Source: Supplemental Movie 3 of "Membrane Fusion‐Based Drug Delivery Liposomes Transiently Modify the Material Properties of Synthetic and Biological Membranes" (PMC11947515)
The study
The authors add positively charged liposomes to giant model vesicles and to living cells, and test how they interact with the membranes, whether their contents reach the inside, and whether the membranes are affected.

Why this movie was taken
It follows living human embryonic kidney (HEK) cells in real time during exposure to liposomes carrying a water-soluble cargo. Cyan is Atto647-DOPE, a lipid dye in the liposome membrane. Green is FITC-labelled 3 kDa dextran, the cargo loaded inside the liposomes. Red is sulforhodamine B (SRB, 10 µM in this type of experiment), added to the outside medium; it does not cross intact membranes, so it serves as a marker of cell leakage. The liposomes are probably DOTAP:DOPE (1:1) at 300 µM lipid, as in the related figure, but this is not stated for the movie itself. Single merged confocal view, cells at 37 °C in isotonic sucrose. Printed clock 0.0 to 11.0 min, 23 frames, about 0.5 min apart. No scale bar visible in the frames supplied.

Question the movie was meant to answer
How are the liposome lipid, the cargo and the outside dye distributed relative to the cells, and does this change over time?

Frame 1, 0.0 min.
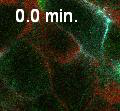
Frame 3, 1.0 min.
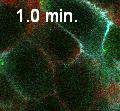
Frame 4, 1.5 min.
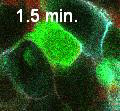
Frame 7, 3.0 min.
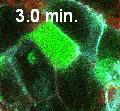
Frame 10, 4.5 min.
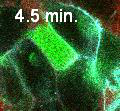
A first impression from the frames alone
A pocket of medium closes against the one cell that then loads, and a lipid cap takes its place. Seen: the SRB crescent thins at 0.5 and 1.0 min and is almost gone at 1.5 min, when dextran fills this cell. Atto647-DOPE then thickens along the same end. The closing therefore starts before loading and is not caused by the burst. Inference: a closing cleft could trap liposomes between two membranes and press them into contact, favouring fusion; or the cell was already swelling, and changed membrane tension made it receptive. Little lipid dye is visible in the crescent beforehand, which weakens the trapping version, and a drifting plane could also thin the crescent.

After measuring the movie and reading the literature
Dye pocket beside a cell narrows before loading
In one cell, a crescent of outside dye narrows during the minute before the cell fills with cargo, but similar pockets also close in a control movie without liposomes and cargo jumps at two other places in the same half minute, so a causal link is untested and looks unlikely.

Whether the narrowing has anything to do with loading cannot be tested here: there is one cell, one plane, and none of the four other movies opened carries dextran. What follows separates what is seen from what is guessed.

Seen. At the start the central cell is a small dark section surrounded by a haze of outside dye, densest as a crescent at its lower right end. Over the next minute the crescent thins: its inner edge moves outward about 6 pixels by 1.0 min, when no dextran is inside, while its outer edge hardly moves. Dextran then fills the cell within one 30-second interval. The order the first reader gave is right, in 1 of 1 cell. Sideways drift is too small to make it.

Seen, and against the first reader's story. The section widens on the other three measured sides too. The red peak at the rim is not lost but recoloured by green and blue. Lipid rises gradually at this rim from the first frame and also elsewhere; the thick cap comes mainly after loading. Cargo signal jumps at three main sites in the same interval, not one, and the jump is not a focus jump. In Movie S4, without liposomes, crescents close as fast: one falls from 0.66 to 0.23 of bath in 90 seconds.

Seen, and against a simple focus explanation. The crescent is by far the largest patch of dye loss; the upper right cell's outer wall keeps its width and one gap widens, although several other walls narrow. Sharpness does not step. The S4 crescent closes on one side only, so the control matches the crescent but not the all-round widening.

Inferred. The best reading, about 75%, is a shape change of the cell, a shift of the optical section, or both, early after the switch to sucrose, with no causal tie to loading. Trapping is unlikely, since little lipid is in the crescent beforehand. Swelling-induced receptiveness and early lipid uptake remain possible at about 10% each.

The paper prints this cell at 0 and 1.5 min (Fig. 5C) and plots the sudden rise, but omits the two frames that show the order and, in the passages read, does not discuss the crescent. Supplementary figure images could not be opened. The nearest opened outside work shows tension promoting fusion in SNARE model membranes (PMC5608890). What is left as new is an order of events in one cell. Volume imaging of many cells with cargo would settle it.

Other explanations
1. Closing cleft traps liposomes and favours fusion (about 5%). For: narrowing precedes loading (1 of 1 cell); lipid later is brightest at this end; loss is concentrated at the crescent. Against: little blue in the crescent in frame 1 (32, against about 120 at the outer edge of the upper right cell); cargo jumps at two other sites in the same interval, with no such crescent seen at the left one; the lower-right bath pocket rises rather than closes (red 79, 85, 88, 107).

2. The cell was already swelling and raised tension made it fusion-ready (about 10%). For: section widens on 4 of 4 sides before loading, which the S4 crescent cell does not do; tension raises fusion in a SNARE model system (PMC5608890). Against: one plane cannot show volume; tension was not measured; the paper expects fusion to lower tension.

3. Early lipid fusion, under way at 0-1 min, changes area or volume and closes the pocket (about 10%). For: rim lipid rises in frames 1-3; the paper reports GUV volume increase. Against: crescents close in S4 without liposomes.

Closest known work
Nearest opened: PMC11947515 (source): same cell, same sudden loading and the 0 and 1.5 min crescent frames. Left as new: only the order in one cell, narrowing at 0.5-1.0 min before dextran at 1.5 min.
PMC5608890 (opened): lateral tension raises fusion of vesicles with SNARE model membranes. Same idea as the tension rival; no cells, clefts or cationic liposomes.
PMC7139958 (opened): DOPE/DOTAP/DiR liposomes, about 1700 fusion events per cell in 10 min. Same fast cationic fusion; returned passages do not treat cell contacts.
PMC6538724 (search result only): heterogeneous nanoparticle uptake; endocytic dose, not fusion.
Searches for fusion in intercellular clefts showed no report in the openly licensed papers searched.

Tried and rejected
Lateral drift: at most about 0.6 px per frame, rejected. Focus jump or splice as cause of the green burst: rejected. Uniform focus drift as the whole cause of narrowing: tested on other walls and not upheld (mixed result). Calling the finding an artefact: withdrawn for that reason. Flood-fill area of the dark section leaked at some thresholds and was not used. The closing detector found the main crescent (79 px), but in S6 its largest hits were bath edges and debris, so its counts are not used as rates. Equal pixel scale in S3 and S4 is assumed.

